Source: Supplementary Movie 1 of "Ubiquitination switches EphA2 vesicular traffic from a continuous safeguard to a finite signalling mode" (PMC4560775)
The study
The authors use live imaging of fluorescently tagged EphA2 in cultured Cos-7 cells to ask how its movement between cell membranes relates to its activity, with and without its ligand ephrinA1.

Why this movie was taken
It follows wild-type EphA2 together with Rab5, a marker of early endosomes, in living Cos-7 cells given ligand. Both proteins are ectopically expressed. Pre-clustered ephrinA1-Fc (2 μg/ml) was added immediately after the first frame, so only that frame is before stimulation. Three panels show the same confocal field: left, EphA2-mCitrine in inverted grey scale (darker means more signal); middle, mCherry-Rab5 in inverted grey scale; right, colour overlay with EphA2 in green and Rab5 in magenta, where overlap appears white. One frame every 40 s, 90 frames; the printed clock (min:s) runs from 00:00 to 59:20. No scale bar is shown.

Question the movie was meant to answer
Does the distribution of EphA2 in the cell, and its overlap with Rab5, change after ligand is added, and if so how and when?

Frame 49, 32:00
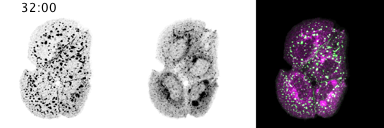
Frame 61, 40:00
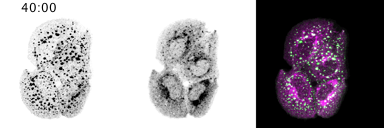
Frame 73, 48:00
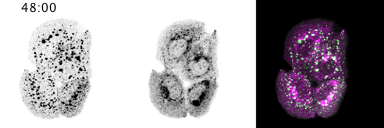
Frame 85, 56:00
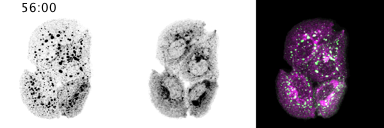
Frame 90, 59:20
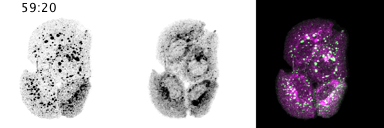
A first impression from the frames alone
One of four cells regains diffuse, fine-grained EphA2 after clearing its surface. Seen: from about 38:00 the lower right cell's fine-grained EphA2 rises steadily to the end and its dense perinuclear band loosens, while the three neighbours stay punctate. Its Rab5 mass stays compact. Inference: late recycling, delivery of new receptor, or receptor breaking away from endosomes into small carriers, switched on in one cell that shares the same ligand bath. If it is recycling, returning receptor is not re-clustered into a rim, which could mean that free ligand is depleted or that the receptor is inactive. A tilt of the focal plane toward the cell surface remains possible.

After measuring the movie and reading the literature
One cell of four refills diffusely with EphA2
About half an hour after ligand was added, one of four neighbouring cells slowly filled again with diffuse EphA2; the new signal is strongest around the nucleus and does not look like receptor returned to the surface, though where it sits was not directly tested.

Ephrin-A1 drives EphA2 from the surface of all four cells into endosomes. In one of the four, at lower right, diffuse EphA2 then climbs from about 34 min to the end, while the three neighbours stay flat or fall. The trend survives shrinking and shifting of the outlines and capping of bright pixels, and the mean signal ends above its level before ligand. The observation is real, for one cell in one field.

Its cause and location are untested: no surface label, z-stack, compartment marker or synthesis block exists for this movie. What can be seen is pattern. Before ligand, and in the minutes after, EphA2 was brightest near the margin and at contacts. Late, it is lowest at the margin and highest around the nucleus, without a rim, and neither contact refills. The gain resembles Rab5 modestly and the surface images hardly at all, although the intervals for the surface reach +0.25. I read this as mainly internal receptor, at about two in three. The reader's further inference, that returning receptor fails to re-cluster because ligand is depleted or receptor inactive, rests on a return that is not shown.

The source could be new receptor or receptor leaving endosomes. Local background gains 29 grey levels while spot signal above it loses about two, and clipped pixels do not decrease; that favours supply, but cannot account for endosomes outside the optical slice. A large cytosolic fragment also remains possible, since the nuclear share of the gain is poorly fixed (0.31-0.82).

Several results count against a special reading. The margin gains roughly in proportion. In Movie 3, without ligand, two of four retracting cells also show rising diffuse EphA2 in fixed boxes, so slow changes of this kind may follow cell shape. Here the Rab5 floor, pattern and outline stay steady, which makes focus or height change unlikely but not impossible. Movie 2, the Y813F mutant, does not show the rise overall.

The source paper does not mention the event. Its surface curve stops at 30 min; its recycling-endosome curve shows wild-type EphA2 accumulating slowly on average, an ordinary partial explanation. In the sister EGFR study, recycling-endosome receptor was not newly made in unstimulated cells, a caution against synthesis. What remains new is a late, cell-wide rise in a single cell, probably everyday variation in an overexpressed receptor.

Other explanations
1. Endosomes dispersing into small carriers, or moving into the slice from above or below (about 27%, counts as internal if carriers). For: spot contrast falls (10-13 to 7 per cell pixel; 24.9 to 22.7 above background). Against: that loss is far below the gain; single plane and clipping prevent exclusion.
2. Retention in the Rab11 recycling endosome (about 13%). For: wild-type EphA2 without added Cbl rises there for about 50 min in Fig. 5a; perinuclear excess. Against: does not alone give a cell-wide rise. No Rab11 channel.
3. Return to the plasma membrane (about 15%). For: signal reaches the margin and margin gain is 1.3-1.4-fold; Fig. 3b shows recycling to the surface within minutes without ligand. Against: no rim, no contact refill, gain pattern unlike the surface image at frames 1, 2 or 3-6. A membrane seen face-on over a cell that changed height is not excluded.
4. Focus, tilt or change of cell height (about 8%). Against: Rab5 floor, pattern, position and Rab5 outline steady. For: Movie 3 shows diffuse EphA2 can rise in retracting cells. Whole-field gain or bleach correction cannot lift one cell.
5. Cytosolic mCitrine-bearing fragment (about 7%). For: diffuse. Against: nuclear/cytoplasmic gain ratio 0.51, but its interval is wide (0.31-0.82) and a large fragment could be excluded from the nucleus; blots average whole populations.

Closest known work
Nearest opened: PMC4560775, the source itself: same cells, receptor and ligand, with average wild-type recycling-endosome accumulation. Left as new: only a late, cell-wide diffuse rise seen in one cell.
PMC4716840 (opened in passages): EGFR in COS-7, same rerouting; cycloheximide shows recycling-endosome EGFR is not newly made receptor without ligand, which is a caution against my synthesis reading; also notes cell-to-cell variance in phosphorylation.
PMC5355957 (opened in passages): EphA2-GFP in perinuclear RCP/Rab14 endosomes, after HGF rather than ephrin.
PMC13575192 (opened in passages): 60 kDa C-terminal EphA2 fragment from MT1-MMP; bears on the fragment rival.
Not opened, abstracts only: PMC12221741, PMC10017364 (export of new EGFR).

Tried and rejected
- Polygon choice: slopes hold when polygons are shrunk or shifted.
- Lateral drift and whole-field display change: rejected. Change of height: made unlikely, not rejected.
- Saturation creating the rise: capping at 100 or 150 keeps it.
- Surface template: frames 1, 2 and 3-6 all near zero, intervals up to +0.25. The single Rab5 figure I first gave (0.54) depends on baseline: 0.30-0.64.
- Nucleus-filling fluorophore: weakened only (ratio 0.31-0.82).
- Perinuclear-first order: dropped, intervals overlap.
- Extra-fine grain as proof of small carriers: dropped.
- Movie 3 as a flat control: dropped; 2 of 4 boxes rise.
- High Rab5 as cause: LR has the highest Rab5, n = 1.
- Literature searches for EphA2 resynthesis or late refill found none; titles and abstracts only.

